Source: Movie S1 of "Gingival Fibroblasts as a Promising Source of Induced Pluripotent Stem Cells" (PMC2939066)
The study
The authors introduce reprogramming factors into fibroblasts from mouse and human gingiva (gum tissue) with retroviruses, pick colonies to make clonal lines they call iPS cells, and test the properties of these lines, including what they can differentiate into.

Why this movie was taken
It is part of the in vitro differentiation tests. The cells are clone pGF-iPS-4F-3, made from palatal gingival fibroblasts of adult male C57BL/6J mice with four factors (Oct3/4, Sox2, Klf4, c-Myc). Cells were floated for 3 days to form embryoid bodies, then plated on gelatin-coated plastic without feeder cells in ES medium and left to differentiate spontaneously. The movie is cited with observations made by about day 20 after plating; its exact day is not stated. Single grey-scale panel, apparently phase contrast, with no marker or stain. No clock or scale bar is printed, and the frame interval and playback speed are not given; many frames in the file are repeats.

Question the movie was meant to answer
What do the cells in this differentiating culture look like and do over the recording, and does this suggest any particular cell type?

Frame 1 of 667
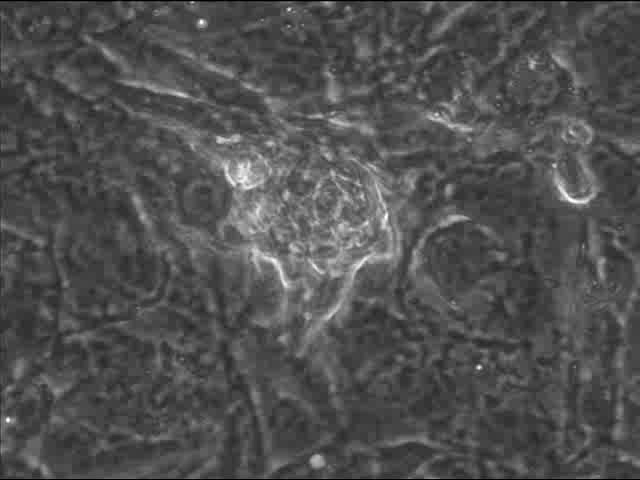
The culture is a mixed outgrowth from embryoid bodies, made by clonal cells reprogrammed from adult mouse gingival fibroblasts. In pluripotent lines generally, aggregating the cells and then letting them attach without feeders loosens the self-renewal programme. Signals between neighbouring cells then push different patches toward ectoderm, mesoderm or endoderm, so one dish can hold several cell types side by side. No marker is used here, so identity must be judged from shape and, above all, behaviour. In other mouse ES and iPS cultures, cardiomyocytes give themselves away by spontaneous rhythmic contraction, driven by membrane depolarisation, calcium entry and release, and sarcomere shortening; neurons would instead show long thin processes, and migrating cells slow changes of outline.

At this moment broad, thin cells form a low-contrast sheet around a thicker, granular mass, probably several cells packed or piled together, though its internal borders are unclear. The mass tapers at its lower edge into stout, bright-edged extensions that reach onto the sheet, suggesting it is anchored and perhaps under tension. Elongated cells run toward it from one side, and a few rounded, refractile cells may be loosely attached, dividing or dying. This shape fits a contractile cluster but does not establish one; motion in later frames must decide.

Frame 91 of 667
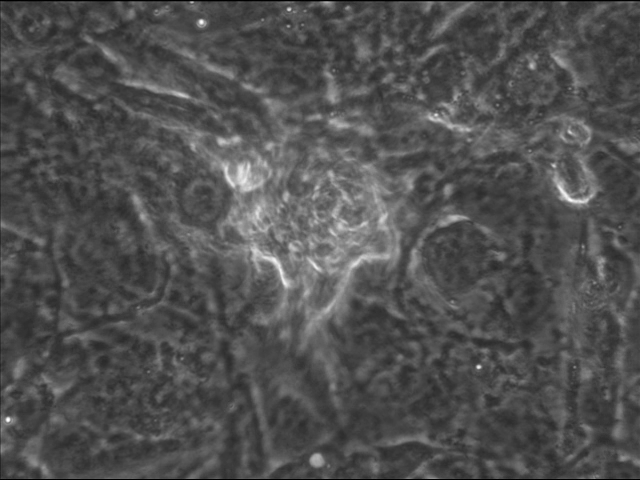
The central mass now behaves as a contractile unit that fires repeatedly: it shortens near frames 31, 53, 77 and 91, and regains its starting shape between each. Every time its curved far edge and inner granules are drawn inward and the lower extension is pulled up toward the mass, while distant sheet cells and the two rounded cells stay put. That rules out stage drift or refocusing. Each contraction fills only one distinct image, repeated for six to eight file frames. The fainter ones look like resting and shortened outlines laid over each other, so an image probably caught only part of a beat and its strength cannot be judged. Small structures beside the mass move with it, so the pull reaches attached neighbours.

Full recovery argues against migration or spreading, which would leave a lasting change. The likely cause is a calcium transient that engages actomyosin, with elastic recoil and calcium removal restoring the shape. Gaps of about 22, 24 and 14 file frames suggest a rhythm as even as such coarse sampling could show, as in cardiomyocytes, but skeletal or smooth muscle-like cells can also contract spontaneously. Without a time scale, no rate can be given.

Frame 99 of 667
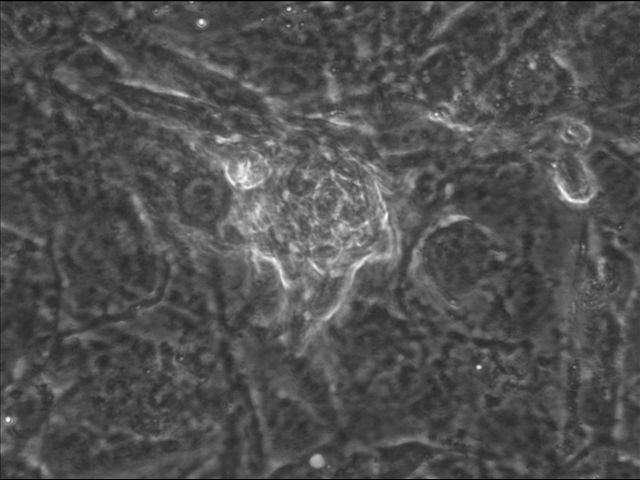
The central mass has completed its fourth cycle and returned to rest: its curved far edge and inner granules are crisp again, and the smeared lower extension has narrowed to a defined border. The rounded, refractile cell on its shoulder, streaked a moment ago, now has a clear outline, so it was probably carried by the pull. The lower margin on the other side of the extension barely differs between the two states, suggesting a firmer anchor there and more movement toward the free edge and the extension. The distant sheet again stays still.

Relaxation in muscle-type cells follows calcium removal from the cytosol, by re-uptake into internal stores and export, which lets myosin release actin. Here, stretched attachments and neighbours probably help pull the mass back. A fourth recovery without net displacement strengthens the case for beating and fits cardiomyocytes, but other spontaneously contracting muscle-like cells remain possible.

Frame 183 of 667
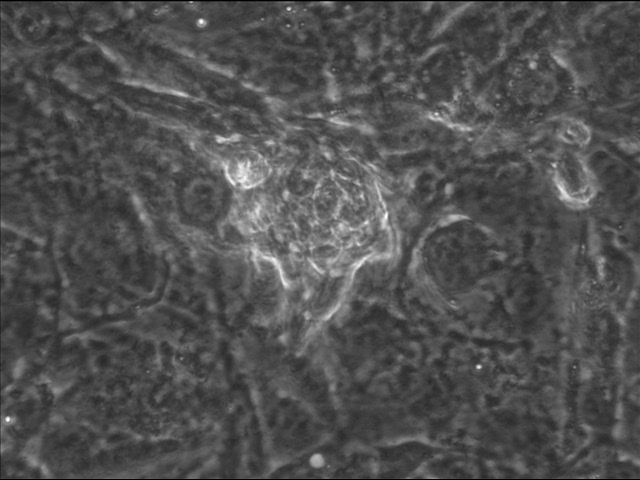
The mass goes on contracting: it shortens clearly near frames 151 and 173, and is at rest again by 183 with its curved edge, inner granules and lower extension in the places they held at 99. At 173 the edge and granules soften and the extension smears toward the mass, as in earlier beats. At 151 the same parts change less, with the resting outline still showing through, so that image probably caught only part of a contraction. Much fainter deformations of the same form, near 113 and 137, may be beats that were almost entirely missed.

If those faint ones are counted, contractions continue every 14 to 24 file frames, with no long pause. Between them the mass does not creep or tighten, which argues against slow, sustained shortening of the kind myofibroblasts show in other cultures. In mouse ES-derived cardiomyocytes, pacemaker current and calcium cycling contribute to the self-generated rhythm (PMC6042741). A similar drive could be acting here, but nothing in this movie reports voltage or calcium.

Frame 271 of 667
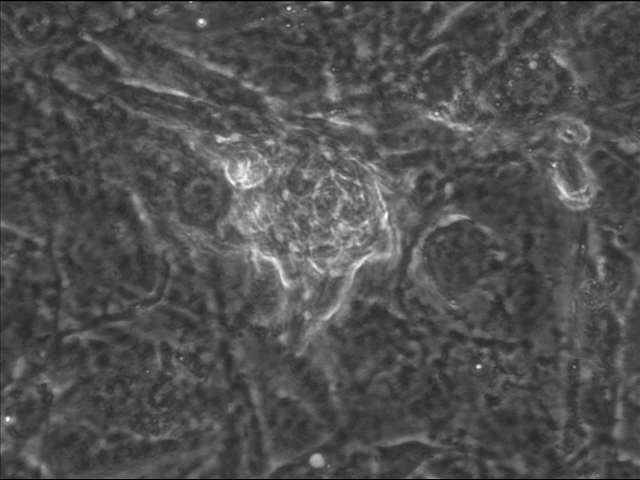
The mass keeps beating, although only partly captured contractions are seen: the curved edge softens and the lower extension broadens near frames 189, 211 and 257, and more faintly near 233. Between these moments, and again at 271, it holds the same resting shape, and the surrounding sheet is unchanged. The changes are small, but they fall in the same places as the stronger beats, so the same cells are probably shortening against the same anchors.

These contractions come every 22 to 24 file frames, close to the earlier spacing, which favours a self-generated rhythm rather than bursts separated by long rests. Their weakness need not mean that the cells pull less. The resting outline shows through the blurred one, as it would if each image mixed a brief contraction with rest. A steady rhythm fits a cardiomyocyte-like cluster, but repeated frames prevent conversion into real time, and the identity remains plausible rather than proven.

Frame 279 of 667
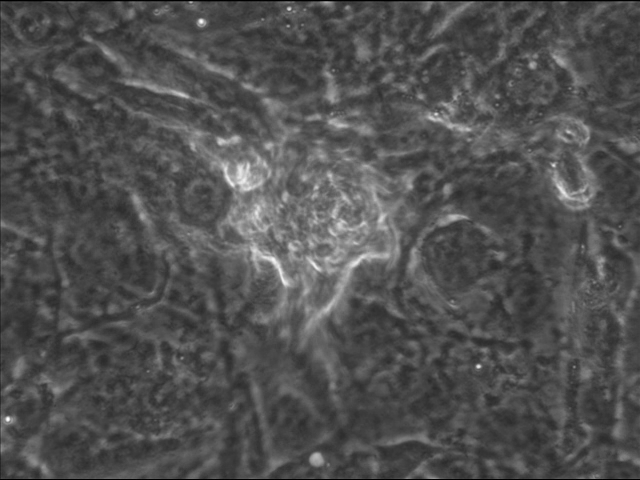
The mass contracts again, about 22 file frames after the last partly seen beat, and this image catches it almost fully shortened. Its curved free edge loses its sharp arc and moves inward by about 2% of the mass's width, the granules beneath shift the same way, and the lower extension is pulled up toward the mass by nearly twice as much. The refractile shoulder cell shifts slightly down toward the mass. Strands above the mass and below the extension are drawn toward it, while the margin on the other side of the extension and the distant sheet barely move. The same parts move as before, so the same cells probably shorten against the same anchors, with the force passing into attached neighbours.

Such abrupt, coordinated shortening from a stable resting shape fits a fresh calcium transient, which in muscle-type cells exposes actin to myosin. If several cells make up the mass, gap junctions may synchronise them, as in cardiomyocyte clusters elsewhere. Recurrent beating at a similar spacing makes a cardiomyocyte-like identity more likely; other spontaneously contracting muscle cells are not excluded.

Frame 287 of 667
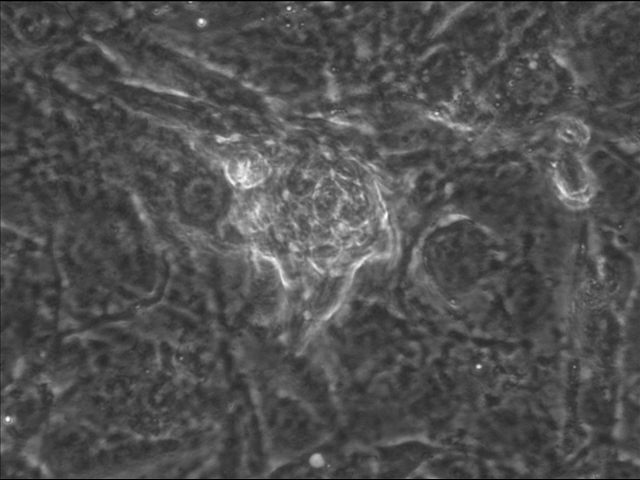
The mass has relaxed from this contraction and is back at the resting shape it held before. Its curved free edge is a sharp arc again, the granules have moved back outward, and the lower extension has thinned and dropped back away from the mass. The shoulder cell has regained its outline, while the margin across the extension and the distant sheet again hardly move.

The whole change from shortened to resting takes one image update. The contraction is therefore brief, and its duration cannot be given even in file frames. That fits fast calcium removal and myosin detachment, probably helped by recoil of the stretched anchors, and argues further against slow myofibroblast-type tension. After eleven clear, reversible contractions, most of them 14 to 24 file frames apart, a cardiomyocyte-like beat is well supported; without a marker, other spontaneously contracting muscle cells remain possible.

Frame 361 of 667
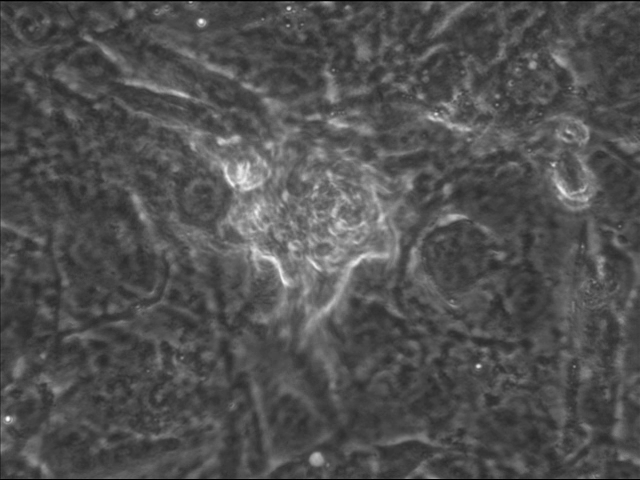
The mass contracts twice in this interval, near frame 339 and again at 361, where it is caught almost fully shortened. At 361 its curved free edge fades, the inner granules shift inward, and the lower extension blurs, broadens and is pulled toward the mass. Cells along its upper border are drawn down too, so the pull reaches them, while the opposite lower margin and the distant sheet stay crisp. The same movement against the same anchors fits another calcium transient engaging actomyosin, probably shared between coupled cells if the mass is multicellular.

The two beats come about 22 file frames apart, the usual spacing. From 287 to 337, by contrast, no clear contraction is seen, only a very faint change near 323. A beat or two may have fallen between images, or the cells may really have paused, as cardiomyocyte clusters elsewhere do not keep a perfectly constant interval (PMC8178324). Pacemaker-like, cardiomyocyte-type beating remains the best guess; other spontaneously contracting muscle cells remain possible.

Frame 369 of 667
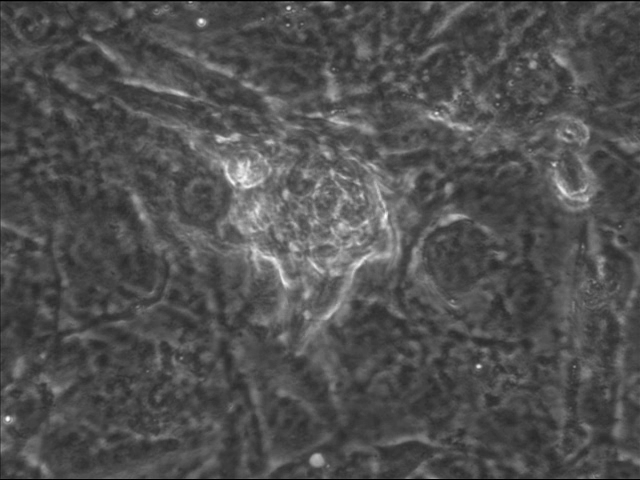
The mass relaxes from this contraction and regains the resting shape it held before, so a full contraction cycle has again ended without lasting displacement. Its curved free edge sharpens back into an arc, the granules spread outward again, and the blurred lower extension narrows as its tip drops back away from the mass. The lower margin on the other side of the extension and the distant sheet stay fixed, so the anchors have not slipped or visibly remodelled.

The shortened state looks unchanged from 361 to 367 because one image is being repeated, and the next image is already at rest. This sets no finer limit on relaxation than before and is not evidence of a plateau. The recovery still fits calcium being cleared quickly so that myosin lets go, with recoil of the stretched attachments. Relaxation alone does not test the rhythm; a cardiomyocyte-like identity remains the best guess.

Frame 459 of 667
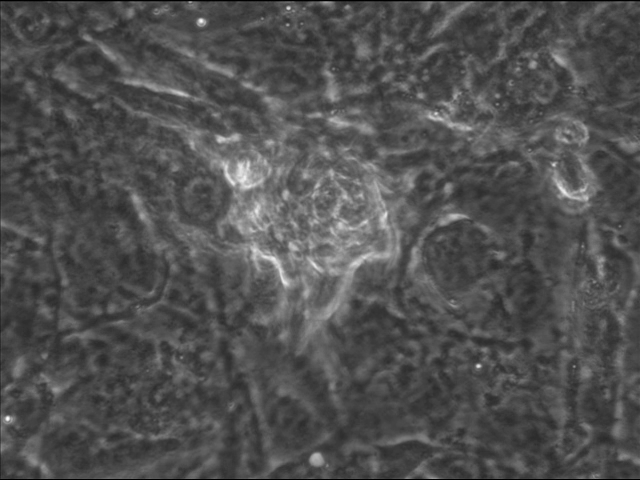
The mass contracts four more times in this interval, near frames 377, 399, 421 and 459, and returns to the same resting shape between them. In each beat its curved free edge fades, the inner granules smear and the lower extension broadens toward the mass, while the margin across the extension and the distant sheet stay sharp. The same cells probably fire the same kind of calcium transient against unchanged anchors, with no sign of lasting tightening.

From 361 the gaps are about 16, 22 and 22 file frames, then 38, with a very faint deformation of the same form near 443 inside the last one. If that is a beat mostly missed between images, spacing stays between 16 and 22 frames throughout. As each image is held for six to eight frames, this scatter is about what an even rhythm would give. A roughly steady, self-generated beat therefore gains support over irregular firing, and cardiomyocyte-like identity remains the best guess, without a marker to confirm it.

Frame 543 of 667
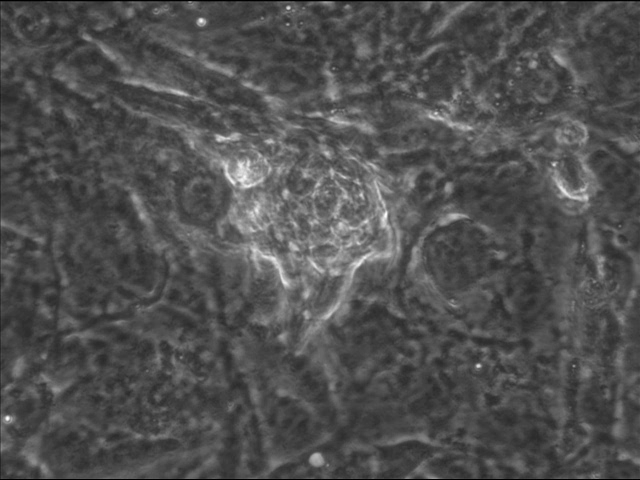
The mass relaxes from the beat at 459 by frame 467, then contracts clearly near 503 and again near 527, and is fully recovered by 533. In the latter beat its curved free edge nearly dissolves, the upper granules smear, and the lower extension and shoulder cell shift toward the body of the mass, while the margin across the extension and the distant sheet hold still. The same cells probably shorten on a new calcium rise, then relax as calcium is cleared and stretched attachments recoil.

The deformation looks larger near 527 than near 459 or 503. The weaker images resemble resting and shortened outlines overlaid, so they probably caught less of similar beats and do not show weaker pulling. The two clear beats are about 24 file frames apart. A faint change of the same form near 481 would divide the earlier gap into two of 22, again the usual spacing. Recurrent contraction without lasting displacement keeps an immature cardiomyocyte-like cluster the best guess, but another spontaneously active muscle cell type is not excluded.

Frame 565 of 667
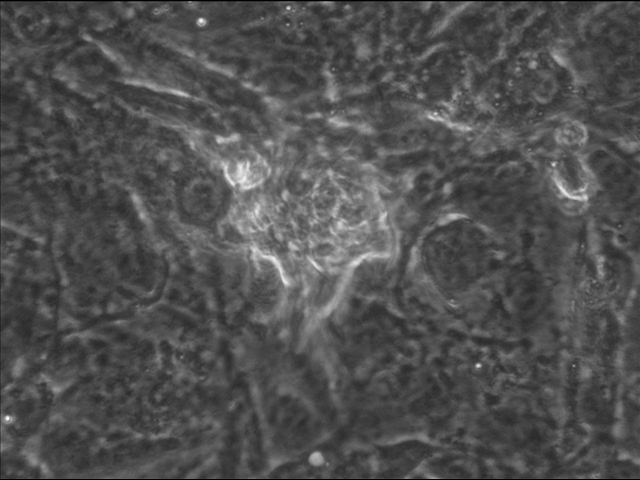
The mass contracts again, shortening near frame 563 after looking at rest at 543 and 557. The curved free edge loses its sharp arc, the granules beneath it and along the upper border smear, and the lower extension broadens and is drawn toward the mass. Strands of the sheet below the extension's tip soften and shift toward it too, so the pull spreads beyond that attachment. The margin across the extension again stays crisp, and the shoulder cell moves slightly toward the body of the mass. The change from rest to shortened takes one image update, with no slow build-up of tension. A fast calcium rise engaging actomyosin remains the likely cause.

This beat comes about 36 file frames after the last clear one, with a very faint change of the same form near 549. If that was a beat mostly missed between images, the gaps are about 22 and 14, within the range seen since the start. A pacemaker-like, cardiomyocyte-type cluster stays the best guess, while its identity remains unproven.

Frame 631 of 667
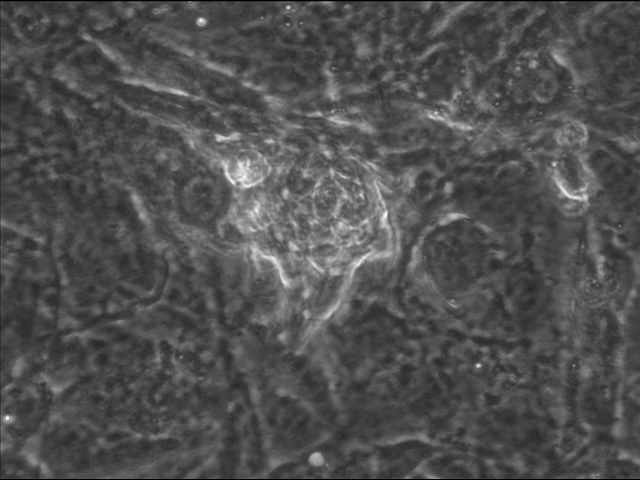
The mass completes three more contractions in this interval: it relaxes from the previous beat by 571, shortens almost fully near 579, then again, less completely seen, near 593 and 617. At 579 its curved free edge dissolves, the inner granules are drawn inward and the lower extension is pulled up toward the mass. At 593 and 617 the same edge and extension soften in the same way, with the resting outline still visible, so these images probably caught only part of each beat. By 631 the arc, granules and extension are back in their resting places, so the anchors survive each cycle without visible slippage.

The gaps are about 16, 14 and 24 file frames, again the short spacing seen from the start, so the mass keeps beating without a long rest. Calcium clearance and myosin release, helped by recoil of the stretched attachments, remain the probable cause of each recovery. Repeated beating from a stable resting shape still favours a cardiomyocyte-like cluster, without proving its identity.

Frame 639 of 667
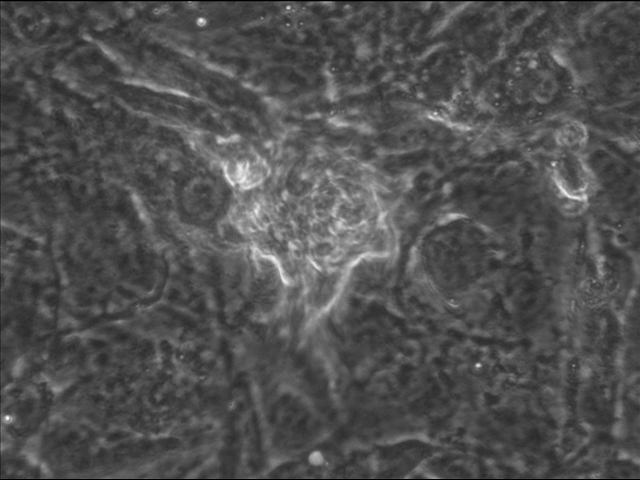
The mass contracts again, going from a crisp resting shape to a deformed one in a single image update. The upper part of its curved free edge fades, the granules beneath it smear and shift inward, and the lower extension swings toward the midline and up toward the mass. The shoulder cell loses its upper rim and is shifted slightly toward the body of the mass, by a little less than the free edge moves, so it is probably tugged. The margin across the extension barely moves, and the distant sheet stays sharp. The likely cause is still a rapid calcium rise engaging actomyosin against the same attachments.

This beat comes about 22 file frames after the partly seen one near 617, the commonest spacing in the movie. Recurrent beating at this roughly steady interval keeps a cardiomyocyte-like cluster the best guess, without confirming it.

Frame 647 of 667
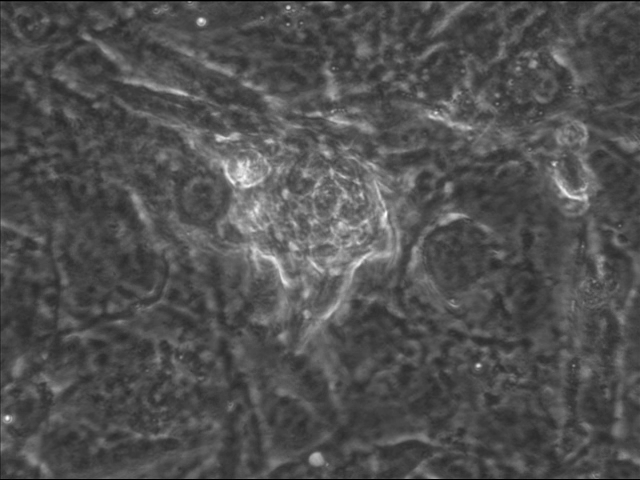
The mass relaxes from this contraction and is back at its resting shape within one image update, as after earlier beats. Its curved free edge moves slightly outward and sharpens into an arc, the granules and a rounded outline inside come back into focus, and the lower extension thins and drops back from the mass toward its attachment. The shoulder cell regains its full rim and moves back slightly, which fits a passive tug better than a contraction of its own. The margin across the extension and the distant sheet barely move.

Movement is smallest at that lower margin and the part of the mass just above it, intermediate at the shoulder cell and free edge, and largest along the lower extension. The mass is therefore probably held at the lower margin, draws its other sides toward it, and recoils outward as calcium is cleared and myosin lets go. Many reversible contractions without lasting displacement make spontaneous beating the firm finding. An immature cardiomyocyte-like cluster remains its best explanation, but this recovery tests neither rhythm nor identity.

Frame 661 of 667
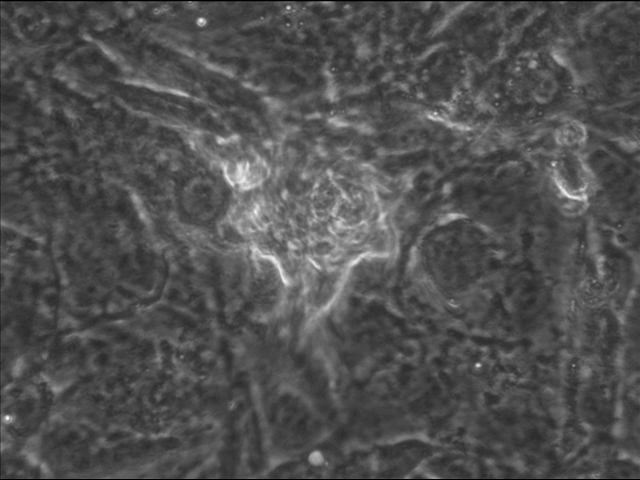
The mass contracts once more: still at rest at frame 653, it is caught almost fully shortened by 661. Its curved free edge fades, the granules and the rounded outline inside shift inward and smear, and the lower extension is drawn toward the midline and up toward the mass. The shoulder cell loses its upper rim again, and strands above the mass and below the extension move toward it, so the pull spreads through the same attachments. The margin across the extension and the distant sheet stay sharp. A rapid calcium rise engaging actomyosin remains the likely cause.

This beat comes about 22 file frames after the last, like the two before it. This is at least the 25th clear contraction, and if the faintest changes are counted, nearly all gaps lie between 14 and 24 file frames. That is about the scatter expected when a roughly even rhythm is sampled by images held for six to eight frames, although small real variation would be hidden. Repeated spontaneous contraction is firm; an immature cardiomyocyte-like cluster is its best explanation, unproven without markers or electrical recordings.

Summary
The embryoid-body outgrowth contains a thick contractile mass, probably multicellular, anchored in a mostly quiet sheet. It beats throughout: at least 25 contractions are seen, near frames 31, 53, 77, 91, 151, 173, 189, 211, 233, 257, 279, 339, 361, 377, 399, 421, 459, 503, 527, 563, 579, 593, 617, 639 and 661, with resting shapes between (271, 369, 647). In the fullest beats (279, 361, 579, 661) the curved free edge and granules move inward by about 2% of the mass's width, and the lower extension is pulled toward the mass by nearly twice that. Attached neighbours are tugged, while one lower margin stays nearly fixed. The resting shape returns without lasting displacement; the last recovery was not seen.

The probable cause is a rapid calcium rise engaging actomyosin, then calcium removal and recoil of stretched attachments. Neither calcium nor voltage was recorded. Most gaps between contractions are 14 to 24 file frames (mean about 20 if very faint ones count), which fits a roughly even rhythm sampled by images held six to eight frames. Real time is unknown, so no rate can be given.

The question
The movie largely answers it. One cell mass contracts spontaneously, repeatedly and reversibly among broad, thin, mostly still cells. Resting frames 271 and 369, set against contracted frames 279, 361 and 579, show this best. Abrupt shortening from a stable resting shape argues against migration, stage drift or slow myofibroblast-type tension. It suggests muscle, and the repeated, roughly even beat makes an immature cardiomyocyte-like cluster the best fit; in other work, 59% of mouse iPS embryoid bodies were beating at 14 days of differentiation (PMC3827186). Skeletal or smooth muscle-like cells remain possible, since skeletal myotubes from human pluripotent cells also contract spontaneously (PMC4672046). No striations are resolved and no marker is used.

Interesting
1. The lower extension moves most, the free edge and shoulder cell less, and the lower margin beside the extension almost not at all (271 versus 279). Strong adhesion there, or non-contractile cells, could explain this. The asymmetry is clear; its cause is uncertain. Traction-force microscopy with vinculin and sarcomeric actinin staining would test it.

2. Beats look strong in some images (361, 579) and weak in others (211, 593). The weak ones resemble resting and shortened outlines overlaid, so images probably caught only part of a brief beat; varying force is possible but less likely. The widest gap, 279 to 339, holds only a faint change near 323 and could be missed beats or a real pause. Time-stamped high-speed imaging with a calcium dye would settle both, and blocking pacemaker current or ryanodine receptors would probe the mechanism.

3. Away from the mass, the rounded pair changes outline gradually over the movie, and small refractile granules in the nearby sheet rearrange slightly (47, 271, 657, all at rest). Since resting images are compared and the mass itself hardly changes, beat-linked tugging is unlikely. Blebbing, early death or vesicle movement could explain it; confidence in the cause is low. Viability and lipid dyes in time-lapse would distinguish these.

